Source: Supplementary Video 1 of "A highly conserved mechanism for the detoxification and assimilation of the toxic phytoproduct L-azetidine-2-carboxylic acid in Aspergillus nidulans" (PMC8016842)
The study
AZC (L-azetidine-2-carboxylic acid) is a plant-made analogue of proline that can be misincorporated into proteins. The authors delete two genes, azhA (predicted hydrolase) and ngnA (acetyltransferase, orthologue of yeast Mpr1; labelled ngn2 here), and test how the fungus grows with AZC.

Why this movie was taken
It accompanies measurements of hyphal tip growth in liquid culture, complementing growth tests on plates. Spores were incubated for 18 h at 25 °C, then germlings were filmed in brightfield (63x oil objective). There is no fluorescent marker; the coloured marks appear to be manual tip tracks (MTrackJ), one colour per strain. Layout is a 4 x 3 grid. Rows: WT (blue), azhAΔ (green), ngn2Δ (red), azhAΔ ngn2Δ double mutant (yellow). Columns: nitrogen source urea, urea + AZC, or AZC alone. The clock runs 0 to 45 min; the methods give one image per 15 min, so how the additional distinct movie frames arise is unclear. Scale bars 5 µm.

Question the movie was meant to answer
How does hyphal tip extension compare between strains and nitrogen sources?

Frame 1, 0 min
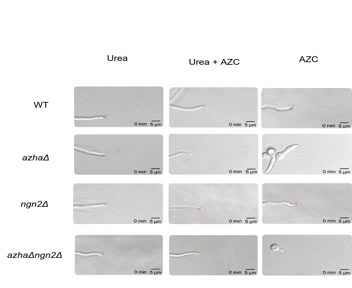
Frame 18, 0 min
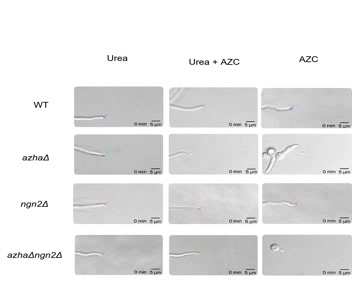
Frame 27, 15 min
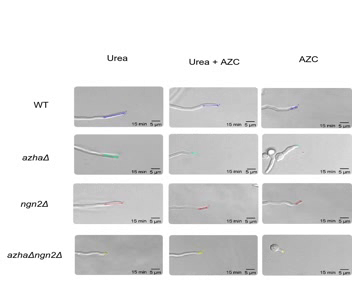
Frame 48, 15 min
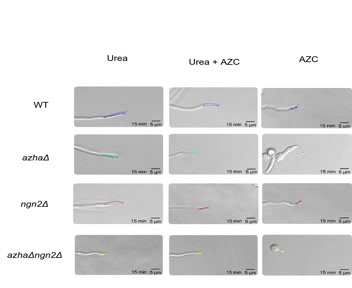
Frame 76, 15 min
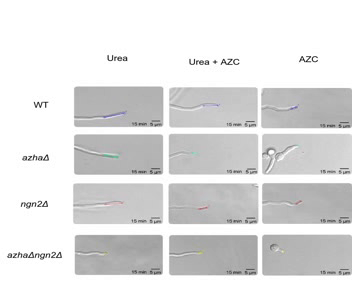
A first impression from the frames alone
Without AzhA, cells on AZC alone germinate, establish polarity, then stay still for 45 min. Seen: azhAΔ spores already bear germ tubes and the double mutant a small outgrowth at 0 min, yet neither extends measurably by 45 min, while wild type and ngn2Δ on the same medium keep adding about 3 µm per 15 min. Inference: germination and polarity choice were completed, probably on spore reserves, and sustained tip growth then failed. This points to AzhA being needed to use AZC as nitrogen, to avoid poisoning, or both. The movie cannot separate starvation from toxicity, or permanent from reversible arrest.

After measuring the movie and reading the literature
Cells lacking AzhA stall on AZC alone
In this movie the one tracked fungal cell lacking the AZC-degrading enzyme AzhA, and the one double mutant, have sprouted but do not measurably lengthen in 45 minutes on AZC alone; the paper already plots this, and its plot also shows many single-mutant tips that do keep growing.

Untested first: the movie has no liquid no-nitrogen control, recovery shift, viability stain or filmed germination. It cannot show why cells stall, whether they recover, or whether spore reserves fuelled sprouting.

What is seen is narrow. The file holds four stills. On AZC alone the wild-type tip advances about 9-10 um in 45 minutes, and ngn2-deleted growth is similar, so the tip-profile measurement detects growth. The one tracked azhA-deleted tube shows no advance in two versions of that measurement. The one double mutant shows none beyond mark and drift effects.

Some measurements went the other way. A second azhA-deleted tube may lengthen about one pixel (0.6 um) late in the movie, but its tip touches the panel border, so it stays undecided. My patch-registration test, which gave zero displacement for the azhA-deleted tube, also failed to recover growth in the controls, so I no longer use its zeros as evidence.

The wider statement, that cells without AzhA stay still, does not hold for the single mutant. Fig. 1B plots this experiment with stated samples of 126 and 362. The double mutant is flat near zero. The azhA single mutant has a median near zero, but at least a quarter of plotted velocities are about 18 um/h or more. 'Germination completed' also fits few double mutants: the authors report 80% inhibition of germination in AZC, although their Results give the matching number for urea plus AZC.

For the cause, the paper's data favour both starvation and poisoning (about 75%, inference). On plates, azhA-deleted colonies on AZC look like no-nitrogen plates, mutants blocked in GABA use are also reduced but grow when urea is added, and AZC does not induce gatA without AzhA. Yet AZC slows azhA-deleted germlings even with urea, and their upper quartile is about the same with or without urea. In liquid, then, poisoning may carry much of the effect; on plates urea plus AZC supports near-normal growth by the authors' account. The double mutant is slow even on urea, so part of its defect is not AZC-specific.

The nearest paper is the source itself. An independent study found A. nidulans spores sprouting in water or glucose alone, so a sprouted but stalled germling is not surprising.

Verdict: the observation is real for the tracked cells, already published, and over-generalised for the single mutant. Low interest.

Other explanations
1. Starvation only: fits the -N-like plate; against, AZC slows azhADelta germlings even with urea. About 10%.
2. Toxicity only: fits the similar upper quartiles with and without urea; against, urea largely rescues plates, and gatA-/amdR- are reduced on AZC alone. About 15%.
3. Cells already dead: a possible end state of either cause, untested for lack of a viability marker.
4. Example cells not representative: strong. 2 azhADelta tubes and 1 double-mutant cell are shown; the azhADelta population is mixed, and the Discussion gives 80% inhibition of double-mutant germination in AZC. The Results give the matching 20% for urea + AZC, so the figure for AZC alone is unclear.
5. Repeated stills or display artefact: rejected; growing panels beside it advance at the same clock steps.
6. General growth defect of the double mutant: it is slow on urea too, so it contributes to that strain, but azhADelta on urea is near WT.

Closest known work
Nearest: PMC8016842 (source, opened) - same strains, medium and movie; reports and plots the arrest and also shows that azhADelta is mixed. Nothing of substance is left as new.
PMC9363317 (opened) - A. nidulans conidia form germ tubes in pure water (40% in 24 h) or glucose in water (50%) and risk aborted growth without nutrients; same idea of sprouting without external nitrogen; no AZC, no azhA mutant, and it notes an earlier report to the contrary.
PMC7695494 (opened) - AZC inhibits hyphal induction in Candida albicans; different fungus, no hydrolase mutant.
PMC7718759 (not opened, search abstract) - AZC misincorporation and proteotoxic stress in yeast.

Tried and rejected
176 frames as time points: only four stills. Whole-panel difference as a growth measure: fails, 3.5 for the still azhADelta panel because of brightness and a sub-pixel shift. Coloured-mark extent alone: marks are faint at 0 min. Patch-registration displacement: failed its positive control on WT and ngn2Delta tips, so withdrawn as proof of arrest. Late 1 px change of the second azhADelta tube: kept as undecided. Seven-query literature search, six of them relevant here, found no closer paper than the source.

